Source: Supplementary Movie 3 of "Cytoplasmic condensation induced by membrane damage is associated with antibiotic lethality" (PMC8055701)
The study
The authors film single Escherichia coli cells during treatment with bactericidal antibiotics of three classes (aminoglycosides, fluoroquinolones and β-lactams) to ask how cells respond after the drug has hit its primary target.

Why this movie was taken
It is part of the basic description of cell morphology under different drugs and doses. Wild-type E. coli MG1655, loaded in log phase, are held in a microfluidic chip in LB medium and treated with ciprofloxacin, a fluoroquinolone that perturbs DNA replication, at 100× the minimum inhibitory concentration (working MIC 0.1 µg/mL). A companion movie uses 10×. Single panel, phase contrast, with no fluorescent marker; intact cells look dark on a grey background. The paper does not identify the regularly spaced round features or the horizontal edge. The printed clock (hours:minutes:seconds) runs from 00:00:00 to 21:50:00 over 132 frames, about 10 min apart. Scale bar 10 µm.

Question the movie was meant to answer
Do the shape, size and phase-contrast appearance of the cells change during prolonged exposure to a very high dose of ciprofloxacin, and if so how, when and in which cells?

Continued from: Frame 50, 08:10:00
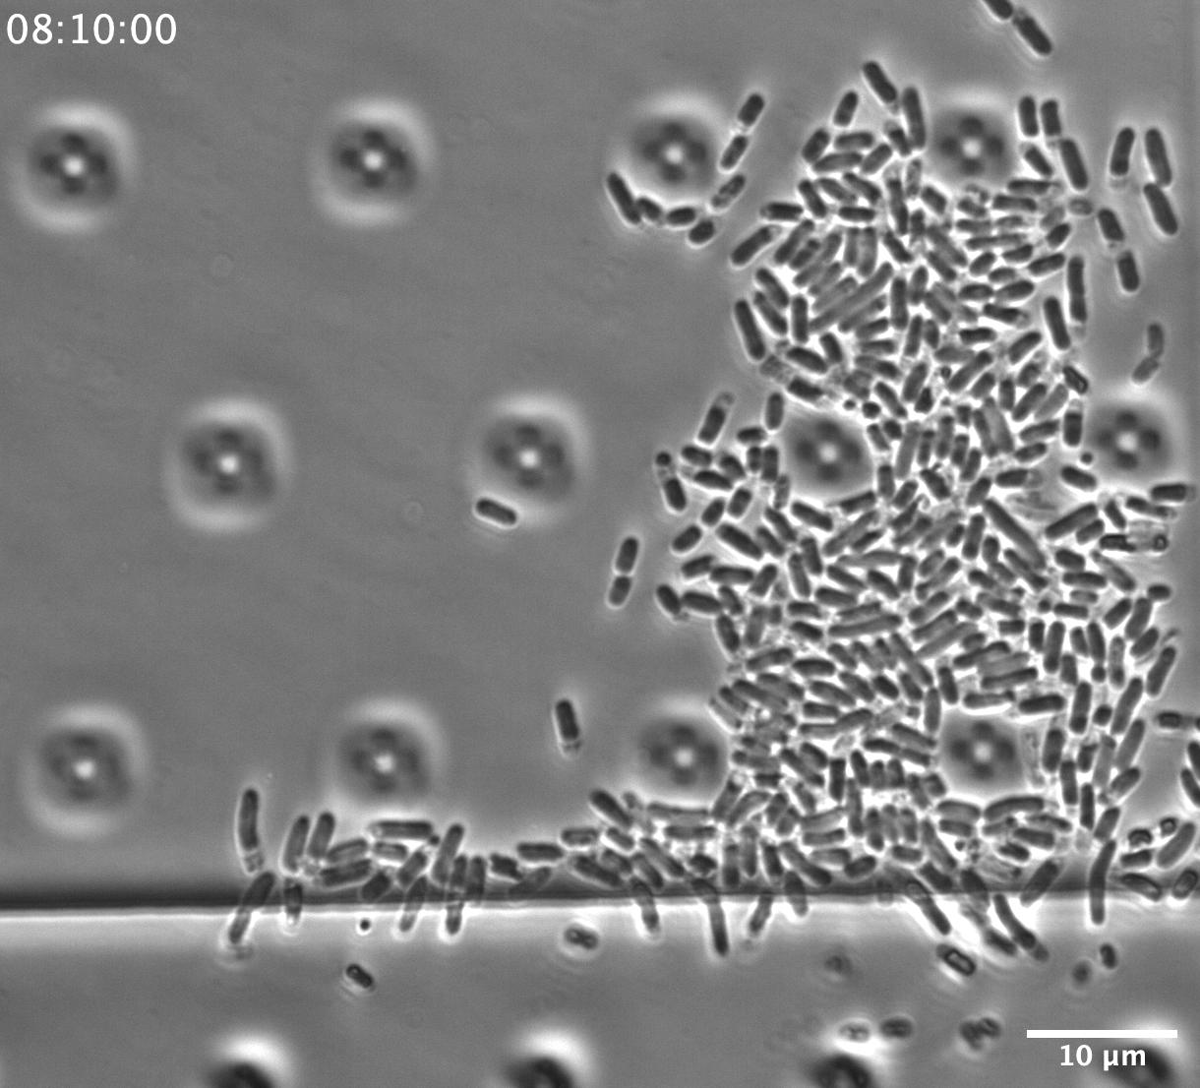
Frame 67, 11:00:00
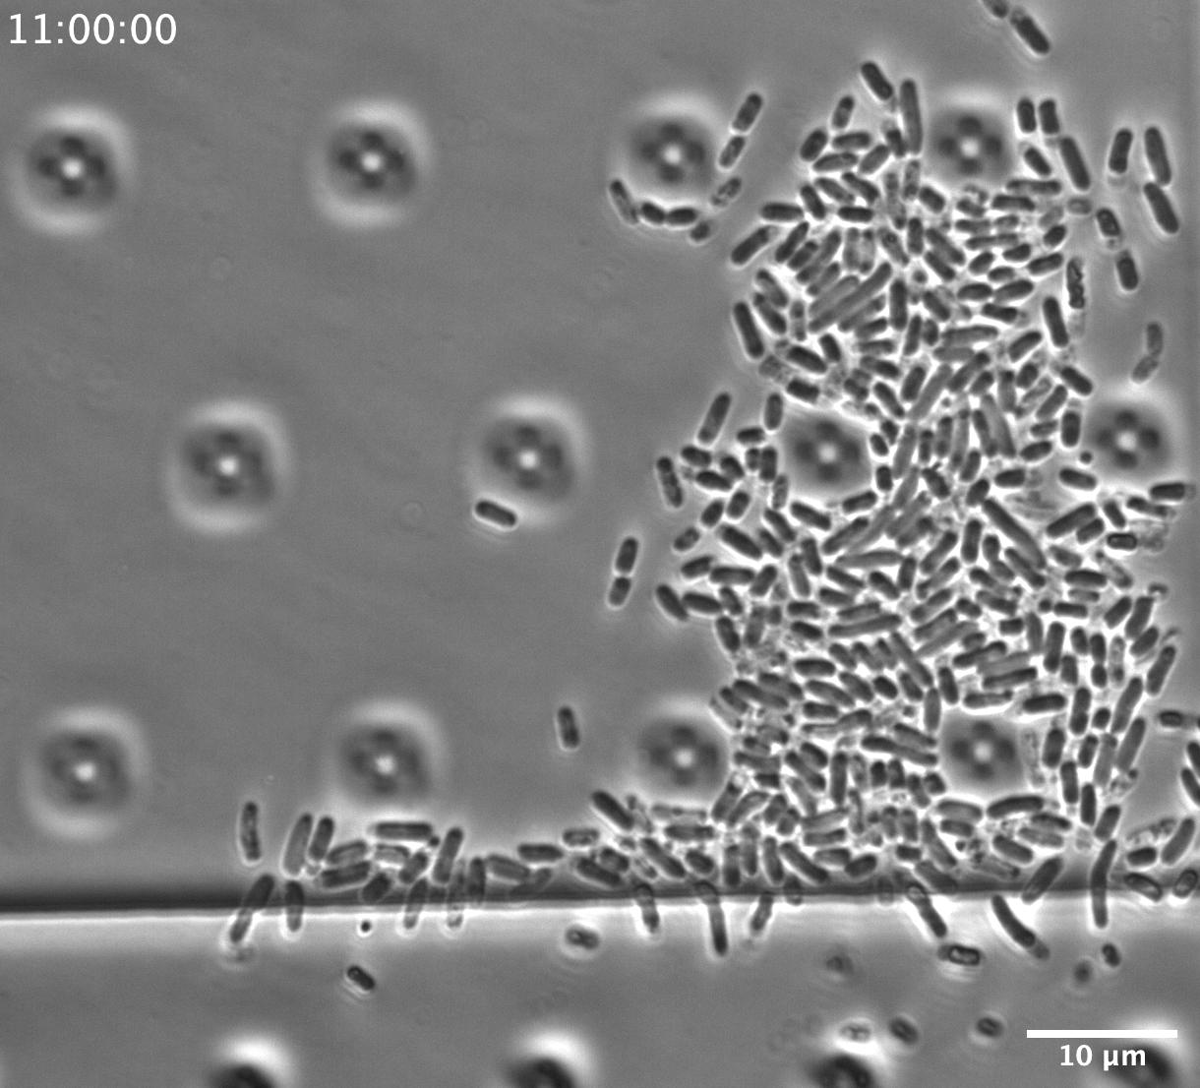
The arrested cells keep deteriorating one by one, and the damage now reaches more of the loose cells around the layer. In the short chain near a round feature, the end rod turns from dense to pale with a dark outline by about 09:10, and a rounded member fades at about 09:50, while the two between them stay dense. The lone rod that had kept a pale pole for seven hours changes suddenly between 08:10 and 08:30: its condensed body spreads back along the cell from about 2.6 to 3 µm and turns grey, then shrinks slowly to about 2.7 µm. Re-expansion together with paling suggests that the inner membrane let water in and contents out, with the wall still holding the outline.

Along the far flank, a long rod that was dense at 08:10 is drawn into dark clumps by 11:00, and two other rods have condensed into short bodies with bright centres. The far-flank rods that refilled earlier keep their length, and the short loner and the isolated pair stay dense, so the state of the envelope varies widely under one dose. No isolated cell filaments or divides.

In the middle of the layer, some rods look greyer, longer and more tightly aligned. Refilling of retracted cells, or sliding and overlap, could explain this; slow regrowth is not excluded, but individual cells cannot be followed well enough to claim it.

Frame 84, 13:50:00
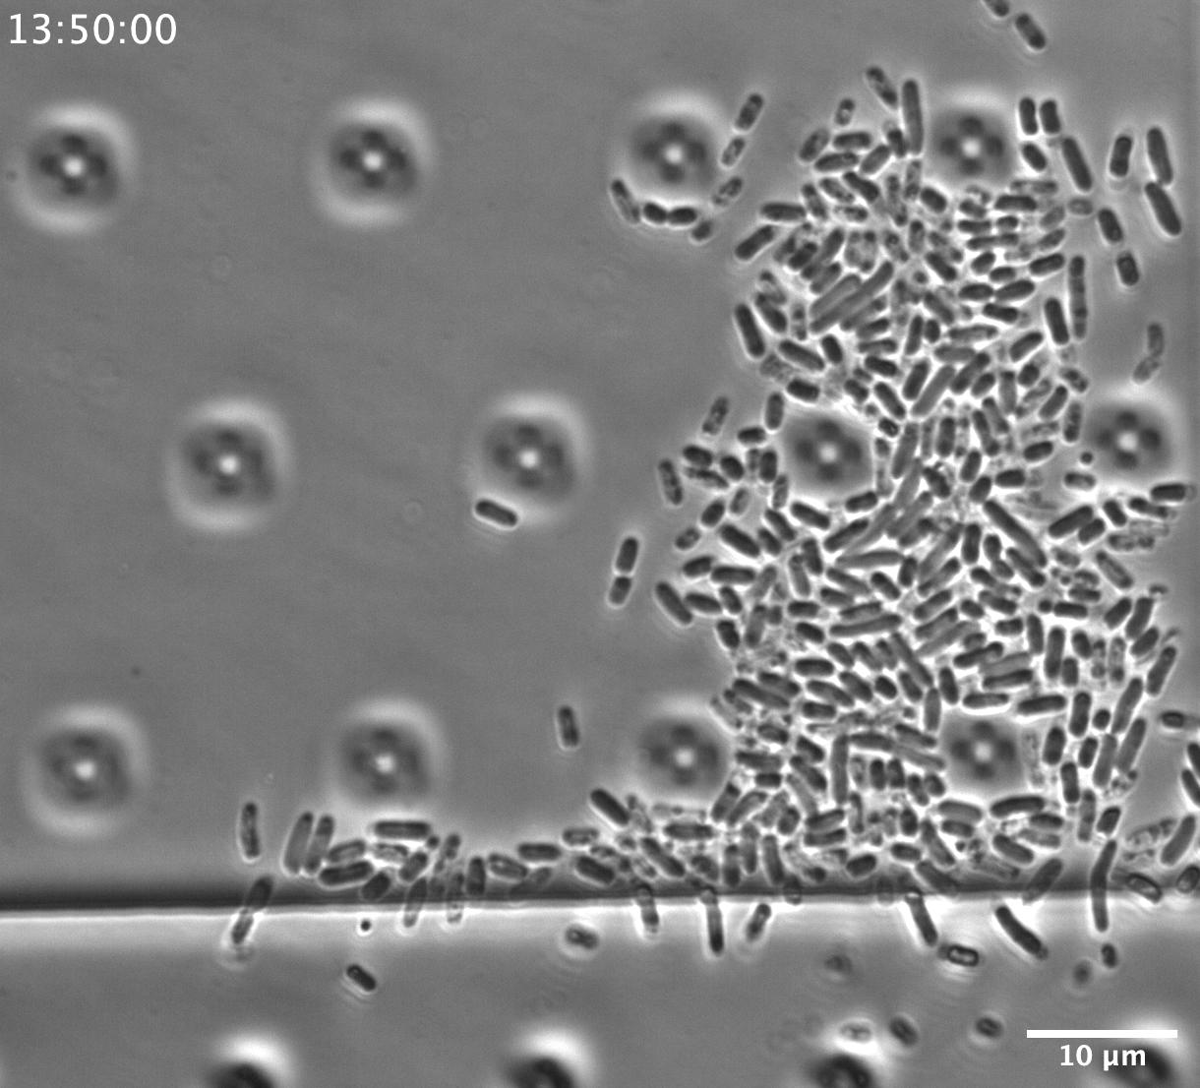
The arrested cells go on losing cytoplasm one at a time, and some re-expand just before they empty. On the far flank, a rod whose cytoplasm had shrunk to a short, outlined body at 11:00 fills its whole length at 11:10 and is pale and granular by 11:30. The long rod clumped at 11:00 draws into a smooth, dense body by 11:30, and by about 13:20 its contents have spread along the full outline as a pale, banded residue. Both sequences fit a membrane that first lets water rush in and then fails to keep the contents, so refilling here is damage rather than recovery.

Other losses show no visible refilling. A few far-flank neighbours turn patchy by about 12:50. On the near flank, a dense rod above the cluster beside a round feature fades to a speckled outline, and one near the horizontal edge becomes pale and granular. Rod-shaped remnants stay in place, so the walls probably outlast the leaking membranes.

The greyer, aligned rods in mid-layer show no clear lengthening, which weakens the regrowth idea. The far-flank rods that refilled earlier, the short loner and the isolated pair remain dense, so cells at one dose still differ widely in how long their envelopes hold.

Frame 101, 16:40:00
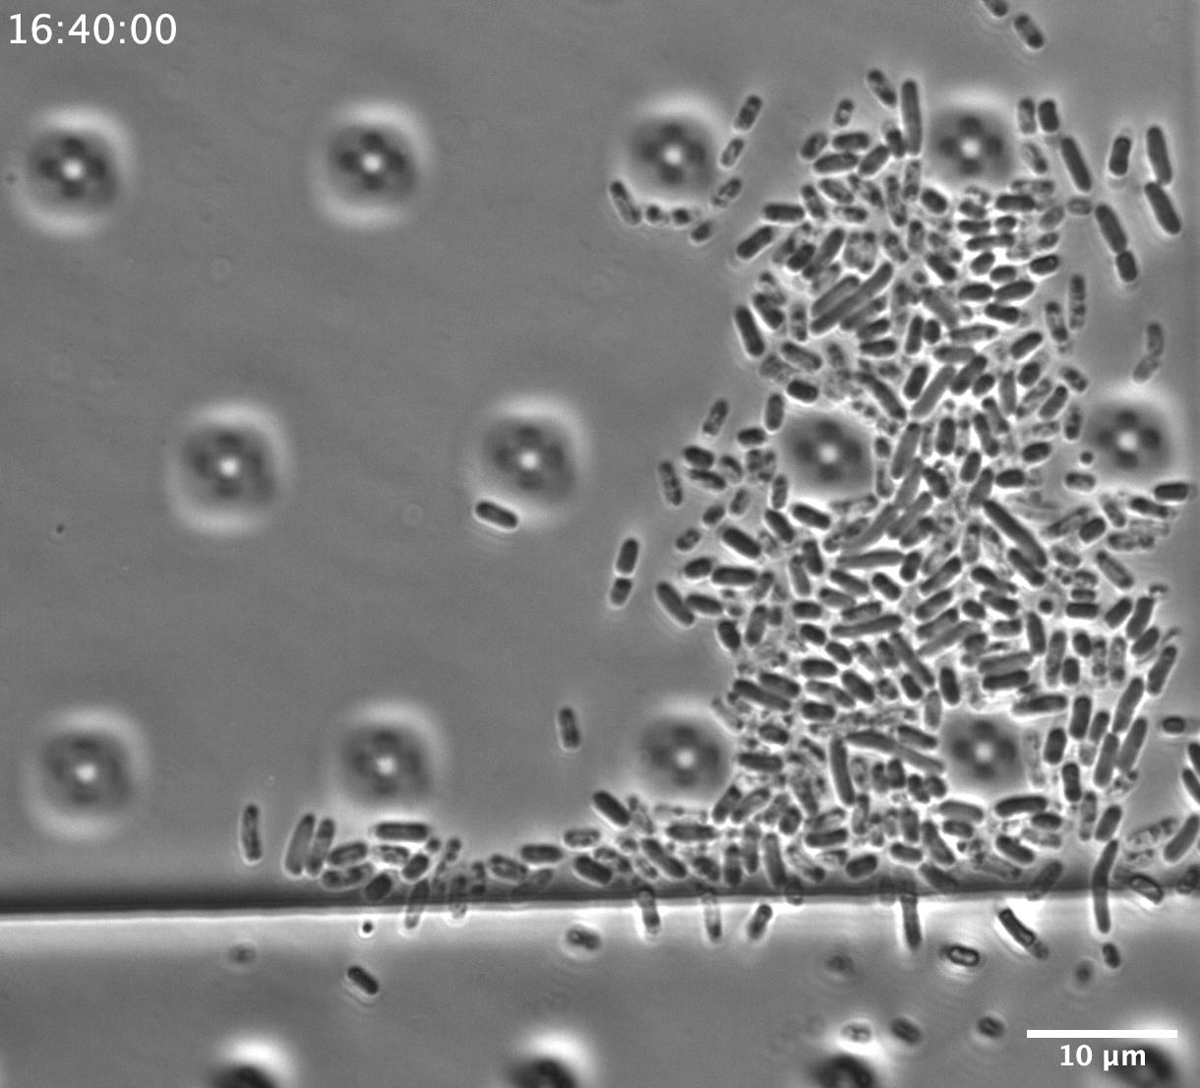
The arrested cells keep losing cytoplasm one at a time, and cells that stayed dense for about 14 hours now fail too. In the chain beside a round feature, two rods still dense at 13:50 are reduced to a row of dark clumps by about 14:50, and a rod lying across the horizontal edge has faded to an outline by the same time. By about 15:10 a dense rod on the far flank has turned pale and granular, and another long one there becomes patchy by 15:50. Each cell changes quickly compared with its long quiet period, which suggests that the inner membrane, probably unrepaired, gives way rather abruptly, while the surviving outline points to a wall that persists.

One far-flank rod does the opposite. Its cytoplasm, drawn in to about 1.7 µm at 12:40, has been spreading back since then and reaches about 3.1 µm by 16:20, close to its length before it retracted. Over nearly four hours this is far slower than the bursts of refilling seen elsewhere, so it could be slow leakage of solutes inward or a partial return of turgor. Filling its old outline is not growth.

The short loner and the isolated pair stay dense, and the mid-layer rods show no clear lengthening, so there is no filamentation and no clear regrowth. A pair straddling the edge disappears whole between 15:40 and 15:50, probably carried off by flow rather than lysed.

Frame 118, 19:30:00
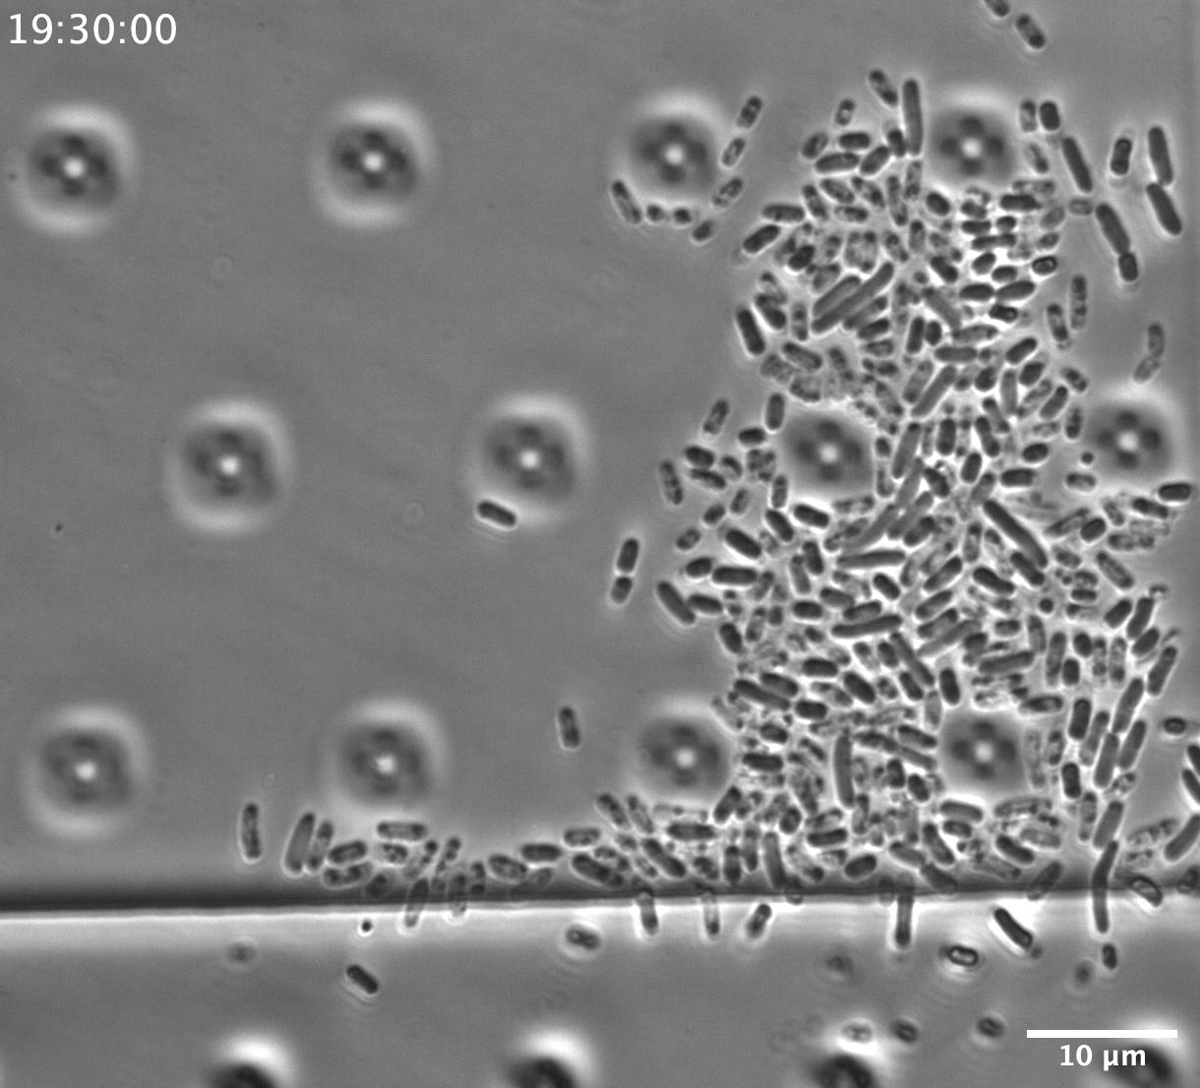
The arrested cells keep failing one at a time, and each failure is brief compared with the many quiet hours before it. Beside the lower round feature, a condensed, dense rod is unchanged at 17:40, swells to fill a longer, curved outline at 17:50 and is a pale ghost at 18:00. As in earlier cells, re-expansion comes just before emptying, which suggests that water enters through a failing inner membrane before the contents are lost. On the feature's opposite side one of two touching bodies has faded by about 17:40, and a rod on the far side stays dense until 18:50 and is granular by 19:00.

The remnants stay in place as rod-shaped ghosts, so the wall probably outlasts an inner membrane that gives way within tens of minutes. Neighbours touching these cells often remain dense, which argues against failure simply spreading by contact and favours each cell's own damage setting the timing.

The short loner stays dense but shortens by about a tenth at 17:40, and one member of the isolated pair keeps retracting slowly while its sister holds its length. Even these quiet cells therefore differ. A dense interior shows retained mass, not viability, and no cell visibly regrows, divides or filaments.

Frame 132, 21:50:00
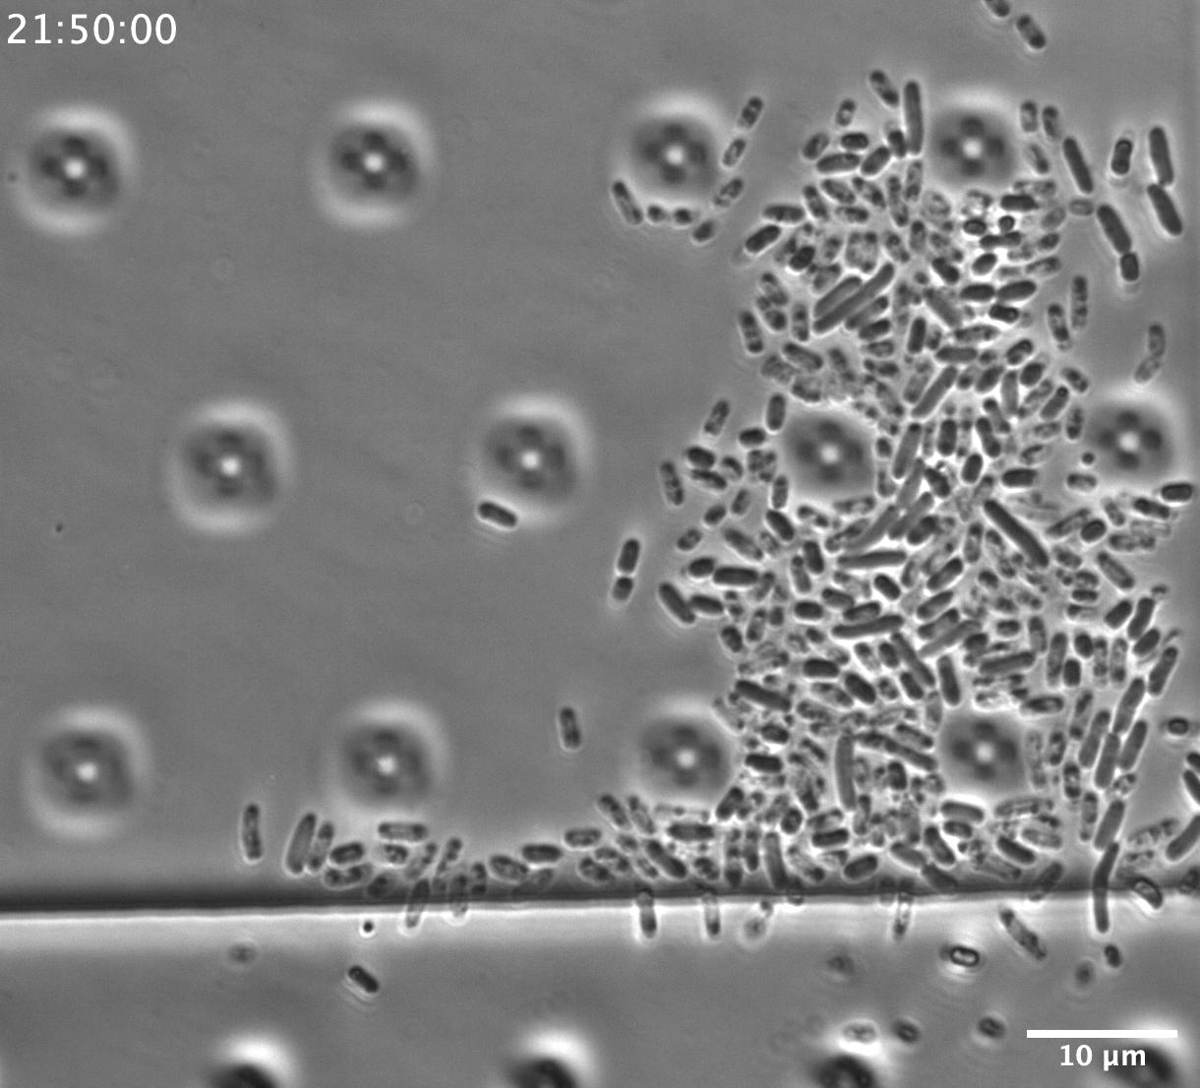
The arrested cells keep failing one by one to the end. At the horizontal edge, a dense protruding rod becomes a pale, patchy ghost by 19:50. A shorter neighbour, dense until 21:00, is a faint smudge by 21:30, a more complete loss that fits lysis with wall rupture. A rod just beyond them stays dense until 21:40 and is pale and granular by 21:50. A rod on the layer's near flank and others on the far flank also turn patchy. Most keep rod outlines, suggesting that the inner membrane usually fails before the wall, probably through accumulated, unrepaired damage.

Many cells are still dense, though not necessarily viable: the short loner, the far-flank rods that refilled hours ago, and the isolated pair, one member of which has slowly retracted to about 1.4 µm. Across the movie, about an hour of slowing growth gives way to retraction of the cytoplasm, then to re-expansion in some cells and staggered loss of contents over many hours, without evident filamentation. That fits a broad shutdown of synthesis at this dose, but phase contrast cannot establish DNA damage, SOS activity or membrane leakage.

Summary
*E. coli* keeps its rod shape because turgor stretches a peptidoglycan wall around dense cytoplasm. Growth needs continued synthesis, and division needs FtsZ. In other work, ciprofloxacin traps gyrase and topoisomerase IV on broken DNA. Here, loose rods lengthened by roughly 10-30% in the first 30 minutes, cells already committed to division probably finished it, and slow growth went on to about 01:00-01:10. Elongation then halted in most cells as pale zones opened at poles or mid-cell, and by about 02:30-03:00 packed cells had become shorter, separated bodies, mainly through cytoplasm retracting from a persisting wall. No cell became a filament, whereas the companion 10× movie shows many, which suggests a broader shutdown of synthesis at the higher dose. Some retracted cells later re-expanded to about their former outline, from 03:00 onward. Others lost contents one at a time, with lysis by 05:10 and 05:30 and then mostly rod-shaped, clumpy ghosts, so the wall usually outlasted the cytoplasm. Complete loss was uncommon. By 21:50 ghosts were widespread, yet many cells stayed dense.

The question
Yes, shape, size and appearance all change, and the movie answers this clearly for the population but only partly for individual cells. Early division and limited elongation (00:00 to about 01:10) are followed by retraction, and packed bodies look smaller and more separated by 04:20. Interiors then turn pale, granular or clumped, in scattered cells at 08:10, more at 13:50 and many at 21:50. Most rod outlines survive, and none becomes a long filament. Loose and packed cells are both affected. Of the isolated cells near the layer, one rod opens a pale pole at 01:20 and fades at about 08:30, one member of a pair slowly retracts, and its sister and a short loner stay dense. Crowding prevents reliable counts, and phase contrast cannot establish death, leakage or DNA damage.

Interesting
First, retracted cytoplasm can re-expand. The rod at the layer's tip goes from about 3 to 2.2 µm and then fills some 4.2 µm by 08:10, close to its length at 01:10, so it refills an old wall rather than growing. Some refilled cells stay full to the end, while others empty within about 10 minutes to two hours. I am confident of the sequence, not its cause; an inner membrane that becomes permeable to solutes would explain it. A membrane label with propidium, and labelled new wall (fluorescent D-amino acids), would test this.

Second, similar cells under one dose empty many hours apart, sometimes beside intact neighbours. Each cell's damage or energy reserve may set the timing; I am confident of the spread only. Membrane-potential dyes with lineage tracking would test this.

Third, many ghosts keep two or three dark clumps, often near the poles. These could be condensed nucleoid or aggregated protein; the pattern is clear, its identity a guess. DNA stain and an IbpA reporter would distinguish them.

